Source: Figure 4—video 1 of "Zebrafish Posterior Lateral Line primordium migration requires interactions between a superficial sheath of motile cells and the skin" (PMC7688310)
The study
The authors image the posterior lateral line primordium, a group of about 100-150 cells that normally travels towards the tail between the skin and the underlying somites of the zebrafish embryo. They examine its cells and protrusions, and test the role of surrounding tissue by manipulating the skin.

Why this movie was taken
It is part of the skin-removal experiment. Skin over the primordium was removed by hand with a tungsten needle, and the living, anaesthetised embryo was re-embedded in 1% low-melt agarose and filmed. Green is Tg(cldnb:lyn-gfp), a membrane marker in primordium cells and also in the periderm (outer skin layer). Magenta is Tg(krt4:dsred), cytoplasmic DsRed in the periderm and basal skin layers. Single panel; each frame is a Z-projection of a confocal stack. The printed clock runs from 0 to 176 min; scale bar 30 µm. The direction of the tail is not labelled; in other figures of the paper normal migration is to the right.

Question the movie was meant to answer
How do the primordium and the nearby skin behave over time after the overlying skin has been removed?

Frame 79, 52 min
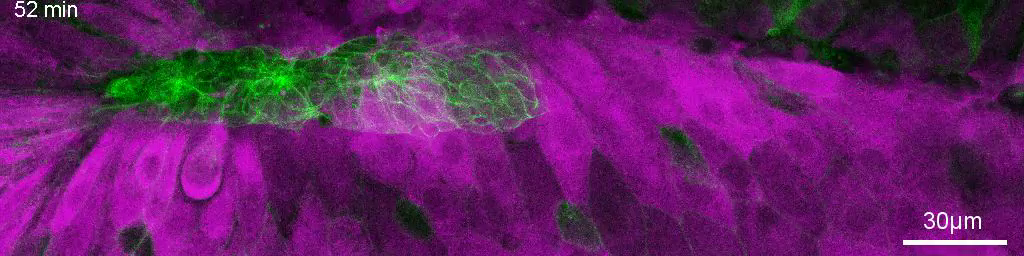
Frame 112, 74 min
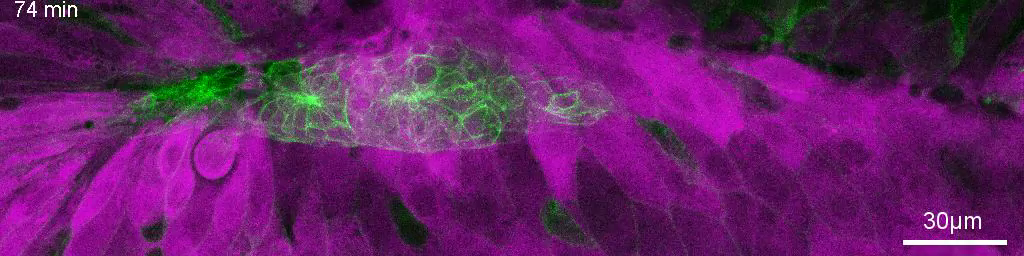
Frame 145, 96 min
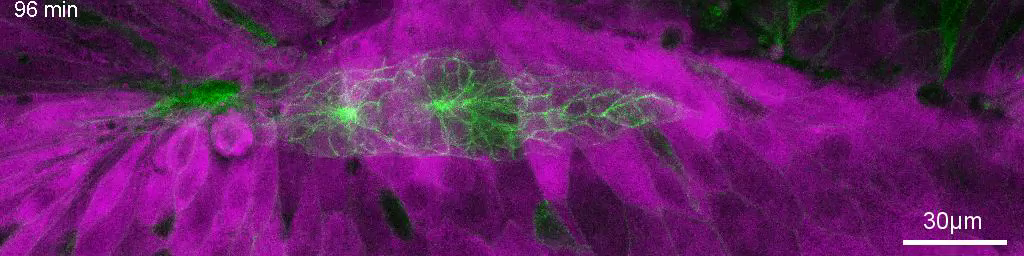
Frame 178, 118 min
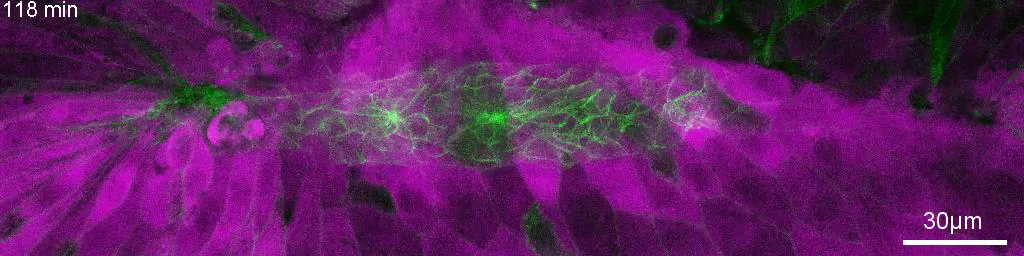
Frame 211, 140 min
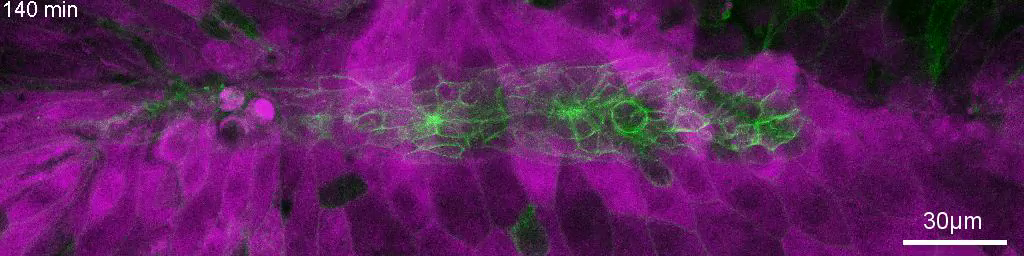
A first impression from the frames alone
Speed keeps rising for about an hour after most of the primordium is covered. DsRed covers all but the hindmost rosette by about 74 min, yet the foci move at only about 0.4-0.5 µm/min until 96 min, 0.6-0.7 by 118 and 0.8-1 by 140-176. If cover alone restored traction, speed should recover promptly. The lag suggests a second slow step, such as adhesion or matrix rebuilding, recovery from surgery, re-forming the self-generated chemokine gradient after a stall, or release of a rear tether, since acceleration follows loss of the hindmost rosette. The frames show only the timing; the mechanisms are guesses.

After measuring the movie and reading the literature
Middle and rear cells regain speed late
In one fish embryo, after skin grew back over a stalled group of migrating cells, the middle and rear of the group crept at about half speed for roughly an hour before speeding up, whereas the front may have kept pace with the moving skin at once.

What could not be tested comes first. There is one embryo in which skin and primordium can both be followed, no sham, and no cut or reporter. The mechanism is open.

The lateral line primordium stalls when its skin is removed and moves again when skin returns. The first reader saw that its rosettes keep accelerating well after cover. The pixels agree: the mid rosette changes from 0.3-0.4 to about 1.0 µm/min near 100 min, the rear one from about 0.5 to 1.0 near 148 min. Of twelve tissue pieces, all twelve moved below 0.6 in the first half hour after their own cover and above 0.75 at 75-105 min.

A further test narrows this. The closing skin slides towards the head over the front of the primordium. Measured against the skin directly above, the four front pieces ran at 0.77-0.87 straight after cover, with no lag. The other eight still lagged by 64-90 min. Against the skin below, all twelve lagged by 41-85 min. So the delay is sound for the middle and rear and uncertain for the front, where contact may restore movement at once, as the paper says.

Meanwhile the tissue stretched: tip to mid rosette grew from 37 to 71 µm, mid to rear from about 27 to 44 µm. In one separation event the rear's trailing cells thinned and a small cluster stayed behind at 140-160 min, while the rear rosette sped up, the mid slowed and the gap shortened. That fits release of a rear tether, but once only, and it cannot explain the mid rosette.

Other evidence cuts against a wide claim. Early creep before cover may be wound contraction or drift. An intact embryo varied from 0.67 to 0.99. The second healing movie rises slowly, but without a wave or drift reference, and its clock disagrees with Figure 5, where 1750 s is labelled 17.5 min. The paper's 28 cells averaged 0.82 after cover, whereas here the averages were 0.62-0.72, so other embryos probably lag less.

The paper reports recovery as rapid and averages it; Figure 6 shows protrusions restored. The nearest other opened work shows that slowed trailing cells stretch the primordium. What is left as new is modest: in this embryo, cover was not enough to bring the middle and rear back to full speed for about an hour. Per-cell speed against time since cover, in the skin's frame and beside shams, would decide.

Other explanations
1. Rostral skin flow lowers ground speed. Stronger than first judged: it removes the lag in 4 of 12 pieces (front) with the skin above as reference, in 0 of 12 with the skin below. It does not explain the other 8. 50% for the front, 10% for the rest.

2. Cover must be complete. The hindmost part is covered only after about 80 min, when the front begins to speed up in the image frame; not excluded. Against as sole cause: the rear step at about 148 min. 20%.

3. Warming, anaesthetic or surgical recovery on a common clock. Against: 70-min spread front to rear; for: Figure 5-video 2 rises fairly uniformly. No sham. 20% as contributor.

4. Normal fluctuation and pre-deposition slowing of rear groups. Intact tissue varied 0.67-0.99 and intact cells span about 0.4-1.25. Hardly explains a two- to threefold ordered rise, but may shape the rear's. 15%.

5. Drift or wound contraction. Contaminates speeds before about 45 min; skin near the rosettes moves little after 95 min, so not the late rise. 5%.

6. Chemokine gradient or matrix rebuilding: untested.

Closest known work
Nearest: PMC7688310 (source, opened), same experiment; it gives average speeds after cover, not their time course or position.

PMC13405218 (opened in passages): slowing trailing cells stretches the primordium and splits rosettes; controls also show periodic slowing and speeding. Same front-rear mechanics; differs in drugs or heat shock, with no skin healing in passages read.

PMC13286361 (opened in passages): integrins and laminin support primordium speed; cites a front-rear phospho-paxillin gradient (Yamaguchi 2022). Relevant to adhesion; no skin removal in passages read.

Abstract only: PMC12190344 (preprint version of PMC13405218) and PMC1847803 (trailing groups slow and settle). The Yamaguchi paper was not found by search.

Left as new: in one embryo, middle and rear speed lags local cover by about an hour while the front does not clearly lag.

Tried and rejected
The first draft claimed a front-to-back wave in all regions; narrowed, because the 4 front pieces show no lag against the skin above. "No lag in edge extension" is kept only as noisy evidence. Alignment to 1-1.5 times cover time was not clearly distinguishable. Bed-cell and debris tracks did not settle early drift. One script failed for memory (26) and was rerun (31). Figure 4E could not be measured as pixels. Figure 5-video 2 is downgraded for its clock conflict.

